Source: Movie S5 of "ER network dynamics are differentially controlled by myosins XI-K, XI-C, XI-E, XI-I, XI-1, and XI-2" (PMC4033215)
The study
The authors transiently express motor-less tail domains of different class XI myosins, intended as dominant-negative inhibitors, in tobacco (Nicotiana tabacum) leaf epidermal pavement cells, and test what they do to the endoplasmic reticulum (ER), using time-lapse confocal imaging and persistency mapping.

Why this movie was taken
It is the example for the XI-C tail (label XIC), one of a set that includes a control expressing only the ER marker. The cell co-expresses the mRFP-tagged XI-C tail (not shown) and GFP-HDEL, an ER marker (green), imaged in the outermost cortex 3 days after infiltration. Four panels, left to right: Original, Tubules, Cisternae, Punctae. Magenta is a computed overlay, not a fluorophore: it marks ER elements of each class scored as highly persistent (present more than 23 s); cisternae are areas above 0.3 µm², punctae below. Recordings were 50 frames in 80 s (0.63 frames/s); no clock is printed, and how the file's frames map onto these is unsure. Scale bar 10 µm.

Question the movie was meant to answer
How does the ER network behave over time in a cell expressing the XI-C tail, and where are its persistent tubules, cisternae and punctae?

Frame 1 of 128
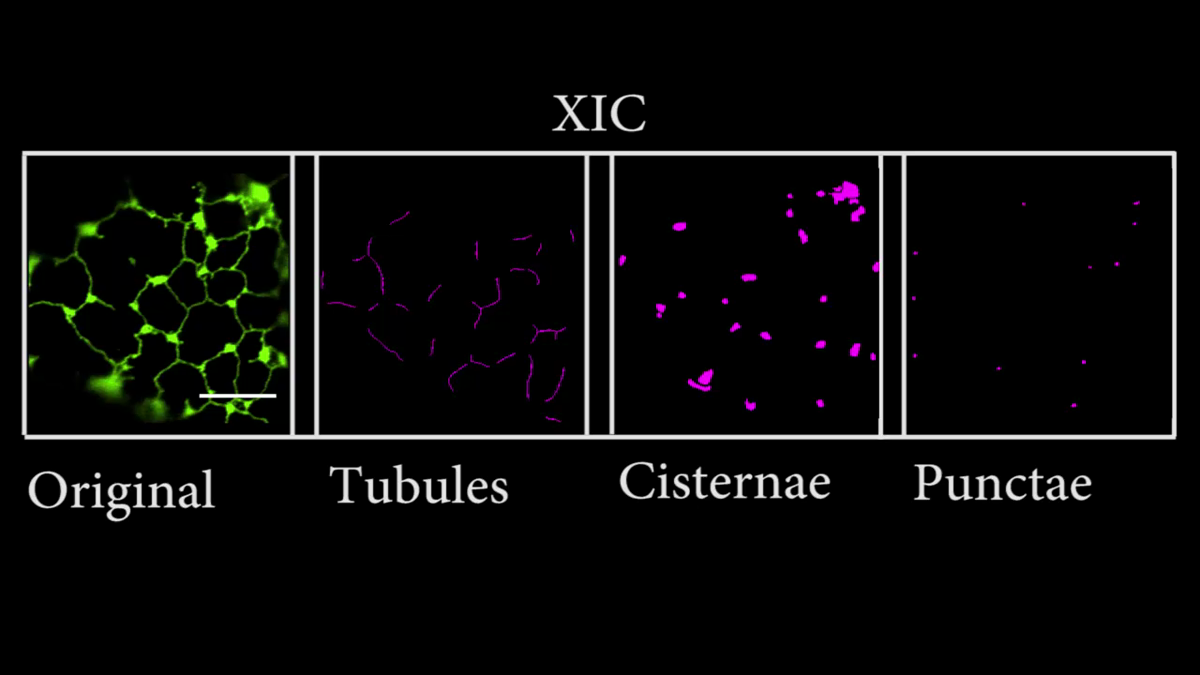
The cortical ER of a tobacco leaf pavement cell is one continuous membrane system, pressed in a thin layer of cytoplasm between the plasma membrane and the vacuole. GFP-HDEL is retained in its lumen, so it outlines thin tubules, flattened cisternae and the junctions joining them. In plant cells generally, class XI myosins walking on actin drive much of the growth, sliding and flow of this network, while some sites stay fixed, probably including contacts with the plasma membrane. The XI-C tail lacks a motor, so it could compete with native myosin for cargo or pair with it unproductively. The test is whether that leaves more of the ER standing still.

Here the ER is an open polygonal network, most meshes 3.5–8 µm across with one of about 14 µm, mostly joined at three-way junctions, many of them swollen into small cisternae. It is neither fragmented nor collapsed into sheets. The persistency maps mark about thirty short tubule stretches, about two dozen cisternae, many matching bright junctions, and only about a dozen punctae. Persistence therefore looks concentrated at nodes, with only parts of the tubules between them held. The control cell of the same study carries far fewer marks in an equal field: five tubule stretches, one cisterna and six punctae. A single frame shows no motion, and one cell of each kind cannot assign that difference to the XI-C tail.

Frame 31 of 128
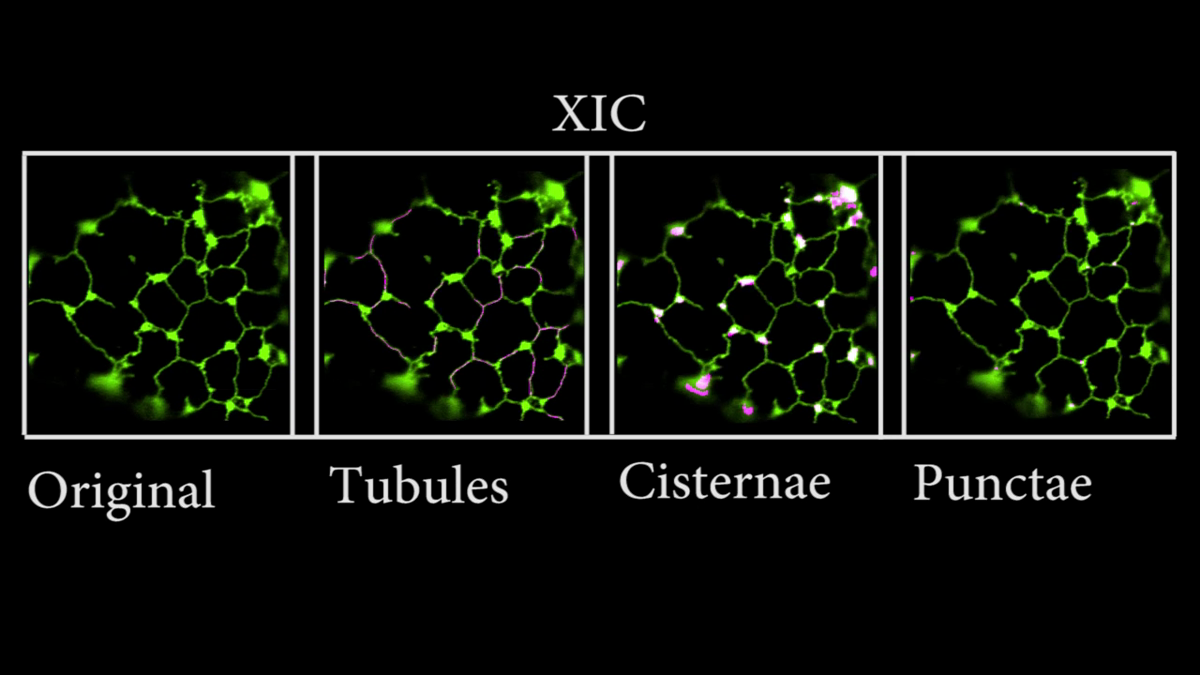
The ER has not moved between these two views, because both show the same instant: the opening still is the first recorded image, held on screen while the persistency maps stand beside it without their GFP-HDEL. The matching polygons, junctions and swollen nodes therefore say nothing about slowed remodelling.

With the maps now laid over GFP-HDEL, most persistent cisternae coincide with junctions, persistent tubules follow mesh edges, and punctae sit on tubules or at small nodes. Long-lived nodes are probably tethered, perhaps at plasma membrane contacts, with tubules strung between them. Some marks, especially near the cell margin, lie over little ER or over blurred, out-of-focus ER; the maps summarise the whole recording, so membrane may occupy those sites at other times.

The tubule stretches look separate partly because the cisternae between them are scored separately, although some tubules remain unmarked. The tail's effect needs more than one cell of each kind.

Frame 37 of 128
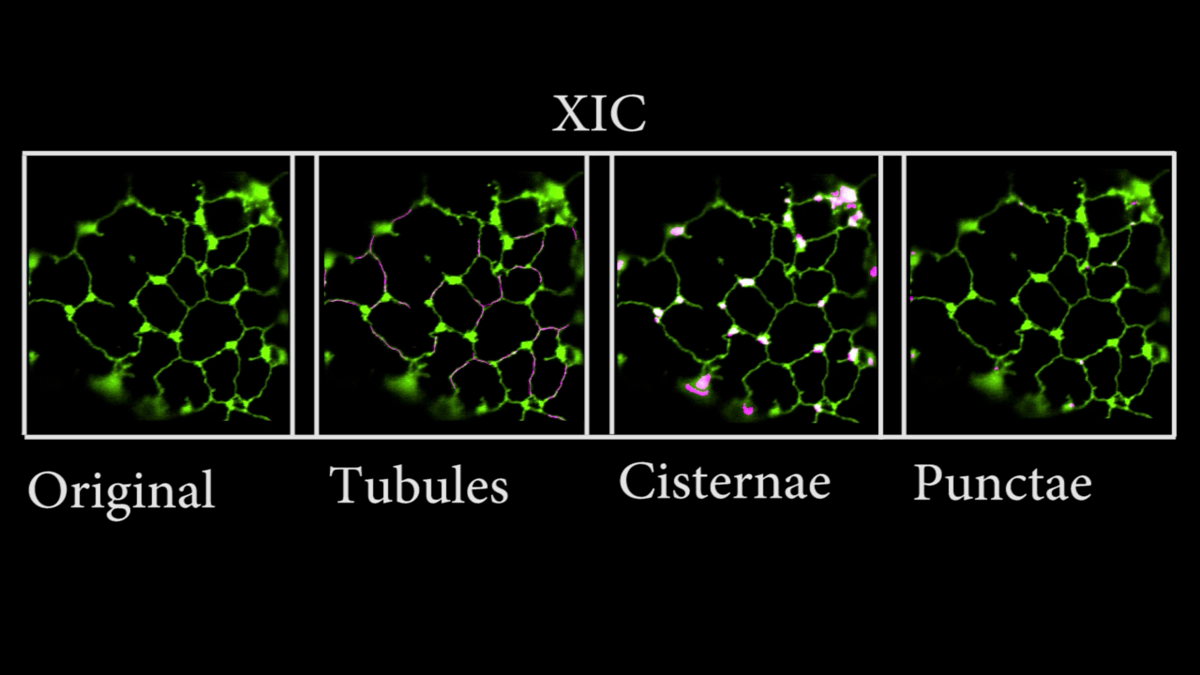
The network is now visibly live, but its remodelling stays local: membrane shifts within nodes while the polygons keep the same edges and three-way junctions. The cisterna at the top of the central polygon goes from a slanted, drawn-out shape to a more compact block and settles more fully into its persistent mark. That suggests a held site whose sheet margin still fluctuates. The elongated cisternae near the upper margin also change outline slightly, and the connecting tubules bend only a little. A blind-ended tubule beside the left-hand pair of junctions neither grows across to a neighbour nor retracts fully.

Native myosin activity probably drives some of this reshaping, but membrane tension and thermal motion could produce movements this small. Little long-range sliding or streaming is seen, which would fit a tail that weakens motor-driven transport. The interval is only about 5 s, yet no stretch of that length in the study's control recording is this still, so an ordinary quiet spell is a less likely explanation, though one control cell is thin evidence.

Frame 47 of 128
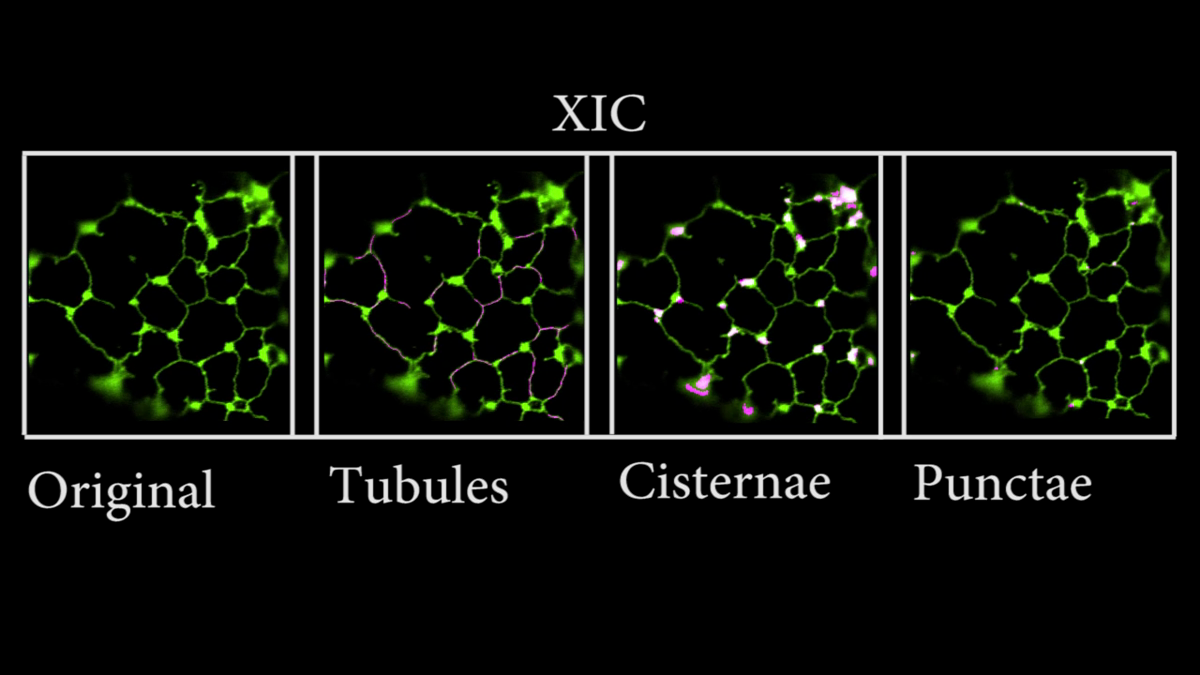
The ER keeps every large polygon and three-way junction, and its remodelling is again confined mainly to the nodes. The cisterna at the top of the central polygon keeps its block shape at first, then late in the interval becomes slanted and tapered again while staying joined to the same tubules. My earlier "settles more fully" was therefore too strong: this sheet fluctuates about a held position.

Below the large upper-right cisterna, a small junction changes from a curled knot to a tight triangle of membrane. Near the lower margin, the small node carrying a persistent punctum slides about 1 µm toward the neighbouring junction, shortening the tubule between them and leaving its mark partly bare. These probably reflect short-range sliding of junctions or membrane moving between tubule and sheet. At the upper node of the left-hand pair, part of the persistent mark is now exposed, so even long-lived cisternae shift slightly. The blind-ended tubule still makes no new connection.

Tethering combined with weakened myosin transport would fit this local, partly reversible motion; the control cell remodels far more over the same time, but a single cell of each kind cannot settle the cause.

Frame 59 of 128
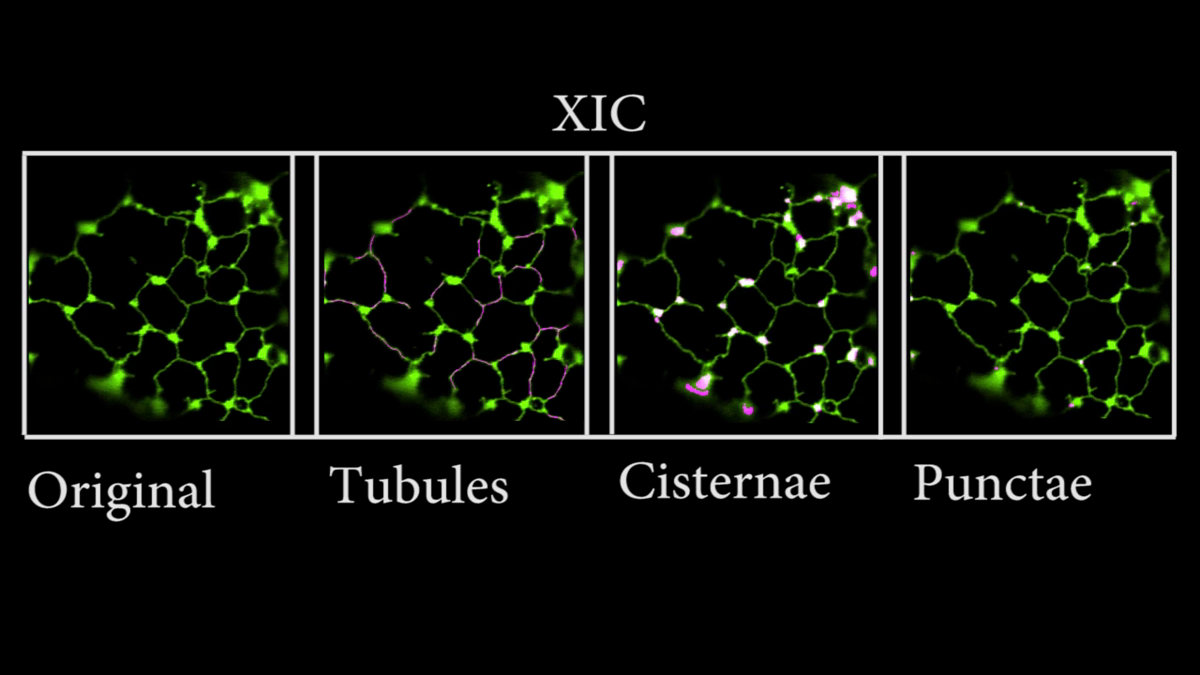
The ER now remodels beyond its nodes. At the upper margin, a short side twig on the beaded tubule gives rise to a thin new strand, which first arches as a small loop and then lengthens beside the parent tubule until it appears to reach the elongated cisterna. Whether the membranes fuse there cannot be resolved. Residual myosin pulling along actin is the likeliest cause, so any block by the XI-C tail is probably incomplete. The strand could also have peeled away from the parent tubule or risen into focus. It lies where no persistent tubule is marked, as expected for a new element.

Elsewhere the polygons hold. A blind-ended spur on the central polygon's lower-left junction begins to lengthen, advancing by well under 1 µm. The tight triangle reopens into a curled knot, the small ring near the lower margin widens a little, and the cisterna atop the central polygon becomes compact. Membrane again covers the mark at the left-hand pair's upper node. These reversals support fluctuation about held sites, although my description of remodelling as confined to nodes no longer covers this whole cell.

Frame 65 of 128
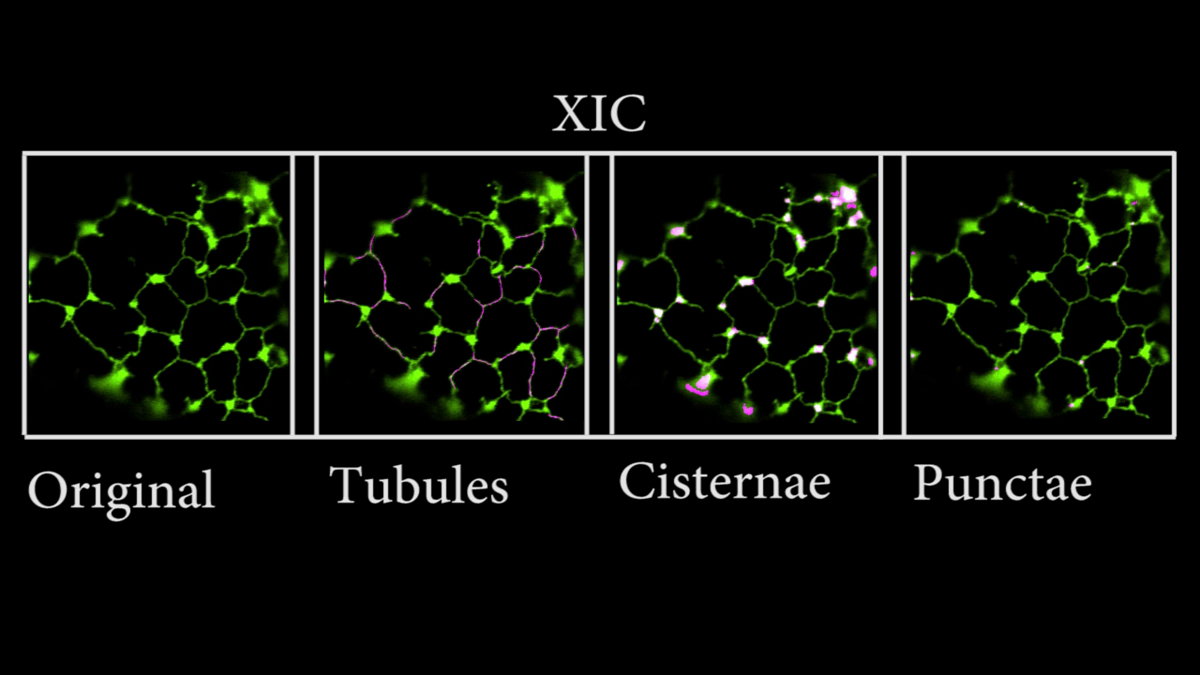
The ER now shifts sheet membrane from one node to the next while the network around it holds. Near the upper margin, the elongated cisterna loses most of its bulk to a narrower bridge, leaving a small node at its old position. The membrane gathers against the neighbouring cisterna below, so that by the end the two form one long sheet. That lower cisterna lies at a site scored as persistent, so it is probably tethered, with mobile membrane sliding onto it or its own sheet margin spreading. Residual myosin could pull this membrane, but tension alone could also redraw it. The whole transfer takes about 5 s.

The new strand survives, still beside its parent tubule and reaching toward the small remaining node, so it was more than a momentary flicker, though fusion stays unresolved. The blind-ended spur at the central polygon's lower-left junction has crept out to nearly 2 µm, and shorter spurs lengthen at the left-hand pair's lower node and near the lower margin, without clear new connections. The curled knot changes shape again. The large polygons persist, so the active remodelling remains mostly regional.

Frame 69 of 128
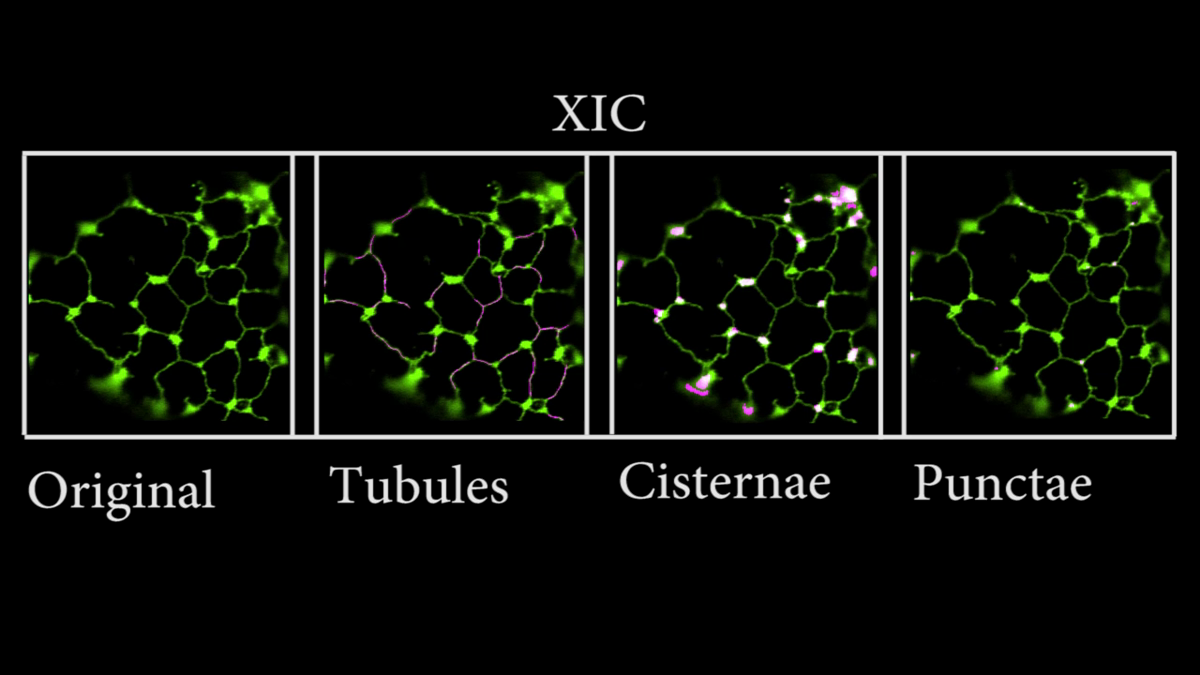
The ER's merged sheet near the upper margin does not last: it pinches into a small upper lobe and the persistent cisterna below, and the two then lie close together again. My "one long sheet" was therefore a brief state, and the lower lobe stays at the site scored as persistent, as a tethered cisterna with loose membrane beside it would. The newer strand now appears to meet the small node above, while its other end looks free of the parent tubule, so the node may have become its firmer attachment.

At the left-hand pair's lower node, the spur is drawn back into the node's lower lobe within one image, and a shorter spur on the other side appears and is lost just as fast. The node then leans toward the large mesh beside it, exposing part of its persistent mark, while its tubules stay attached. Short-lived probing of this kind costs the network no connection.

The curled knot changes shape again, yet every large polygon survives. Residual myosin or membrane tension could drive such short-range rearrangements.

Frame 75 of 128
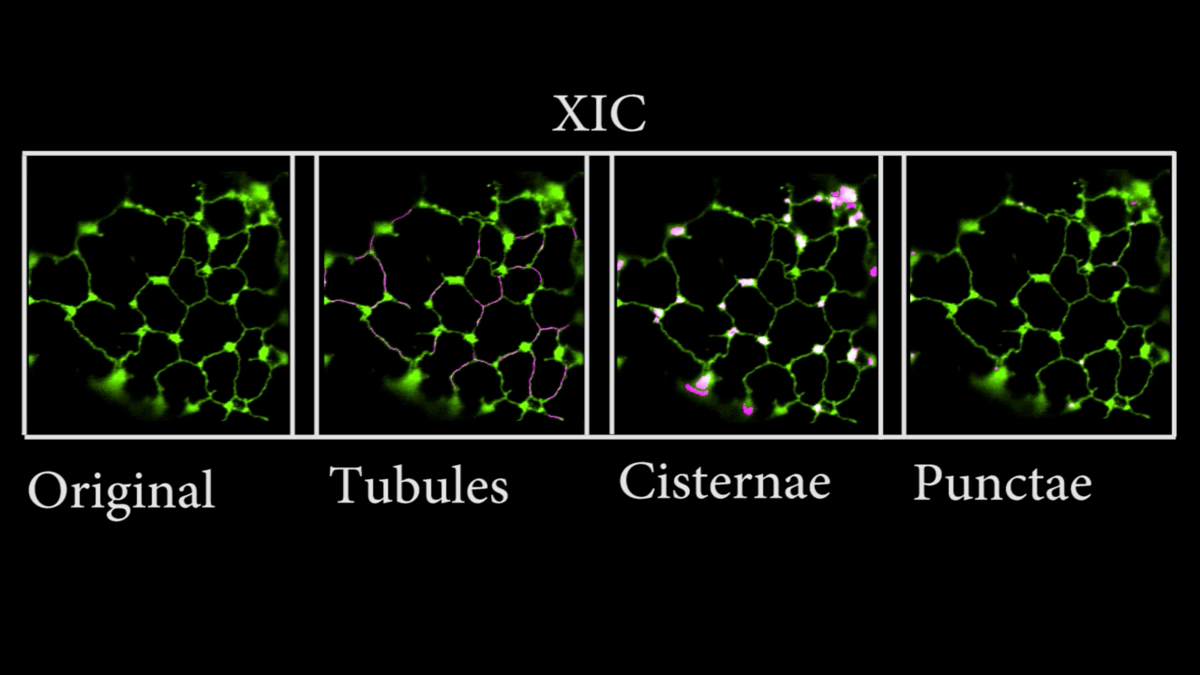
The ER draws the loose sheet near the upper margin into the persistent cisterna. The small upper lobe thins to a neck while the lower body broadens, ending as one compact block over the persistent mark. Across the recent notes, mobile membrane has spread, pinched and then regathered at one site. This strengthens the case for a held node that stores membrane, although the tether itself cannot be seen.

The curled knot below that cisterna reorganises abruptly at the end. Its bright sheet leaves the knot's far wall and gathers into a compact node where the tubules from the cisterna and the marked punctum meet, uncovering a small open ring beside it and leaving the knot's upper arm as a blind hook. The spur on the punctum's tubule is lost at the same moment, probably taken up as the junction slides. At the left-hand pair's lower node, membrane swings back over the persistent mark.

The newer strand wavers but stays joined to the small node, its far end still free. All large polygons survive. Membrane tension, perhaps with residual myosin pulling, could explain such short-range changes.

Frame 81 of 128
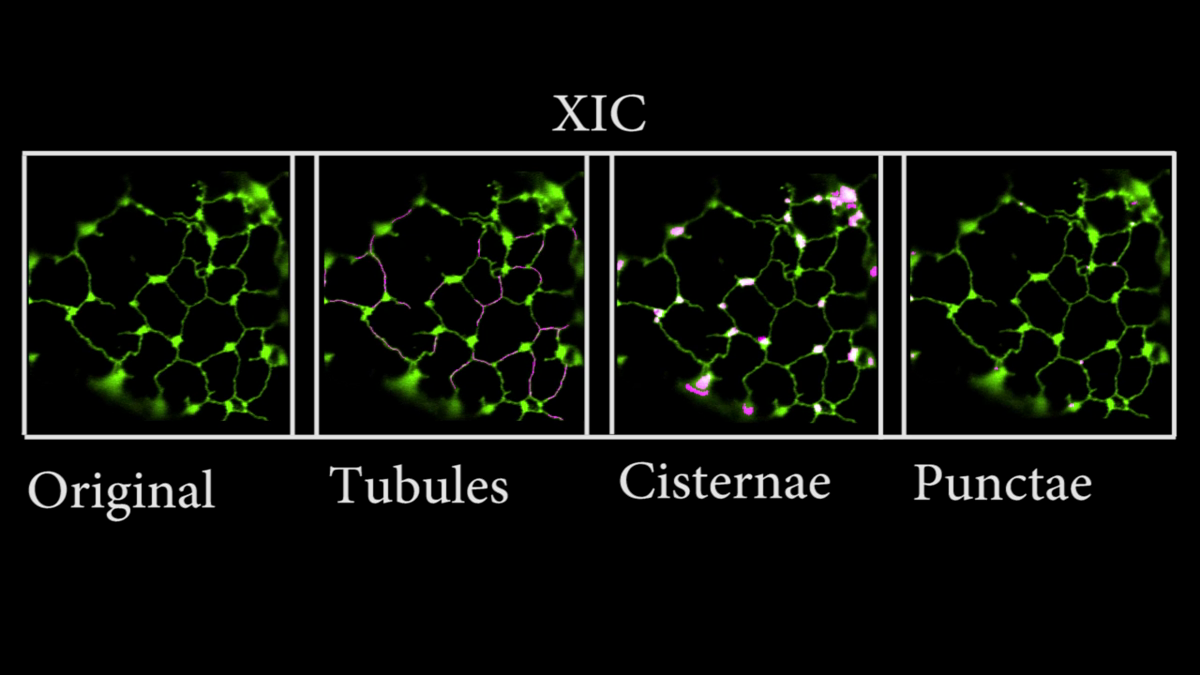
The ER again stretches the persistent cisterna near the upper margin, so the compact block I described was one more passing shape. Its membrane draws out toward the small node above into a long, tapered body, while its lower part stays over the persistent mark. A held base with a mobile upper edge still fits best, with tension along the attached tubules or residual myosin pulling as possible causes.

The junction at the lower right of the central polygon moves slightly away from that polygon, exposing part of its persistent mark, yet keeps its tubules. "Persistent" therefore means long-lived here, not immobile; any tether must allow some play.

The compact node, open ring and blind hook left by the former knot all remain, so that rearrangement was not a flicker. The blind-ended tubule at the central polygon's lower-left junction has crept on to about 2.5 µm, averaging roughly 0.06 µm/s, far below the 1–1.5 µm/s given for plant ER tubule growth (PMC5216105). Weakened pulling would fit, and so would slow extension along cortical microtubules, known from Arabidopsis. The newer strand keeps its free end, and all large polygons survive.

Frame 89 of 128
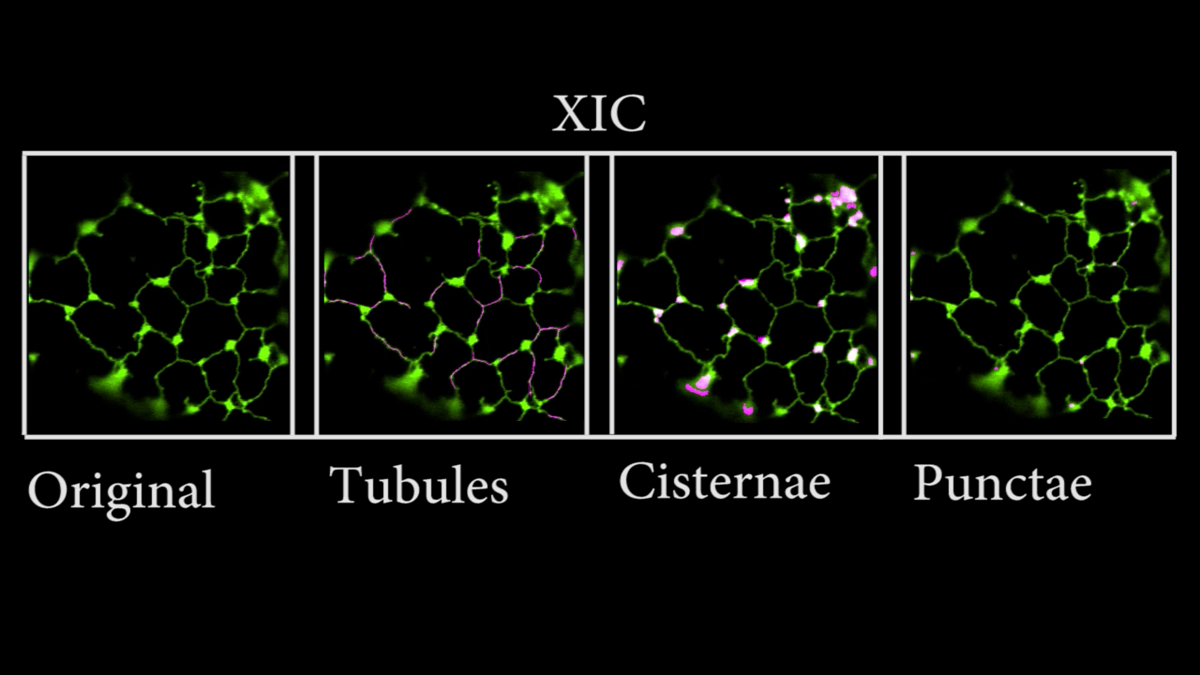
The ER pulls the stretched sheet near the upper margin back into its held node. The persistent cisterna stays drawn out toward the small node above for most of the interval, then shortens into a compact block, leaving only thin membrane above it. Repeated stretching and recoil about one site fits a tethered base under varying tension, though the tether remains unseen.

The cisterna atop the central polygon holds its block shape until the end, then becomes slanted and tapered, exposing part of its persistent mark while keeping its tubules. At that polygon's lower-left junction, the slowly grown blind-ended tubule shortens step by step over about 5 s, losing its whole reach and ending as a curl against its node. It retracts several times faster than it grew, as an unanchored tip would once its hold is lost; a dip out of focus could contribute.

The newer strand keeps its free end and every large polygon survives, so free tips and sheet edges remain more mobile than the network's junctions.

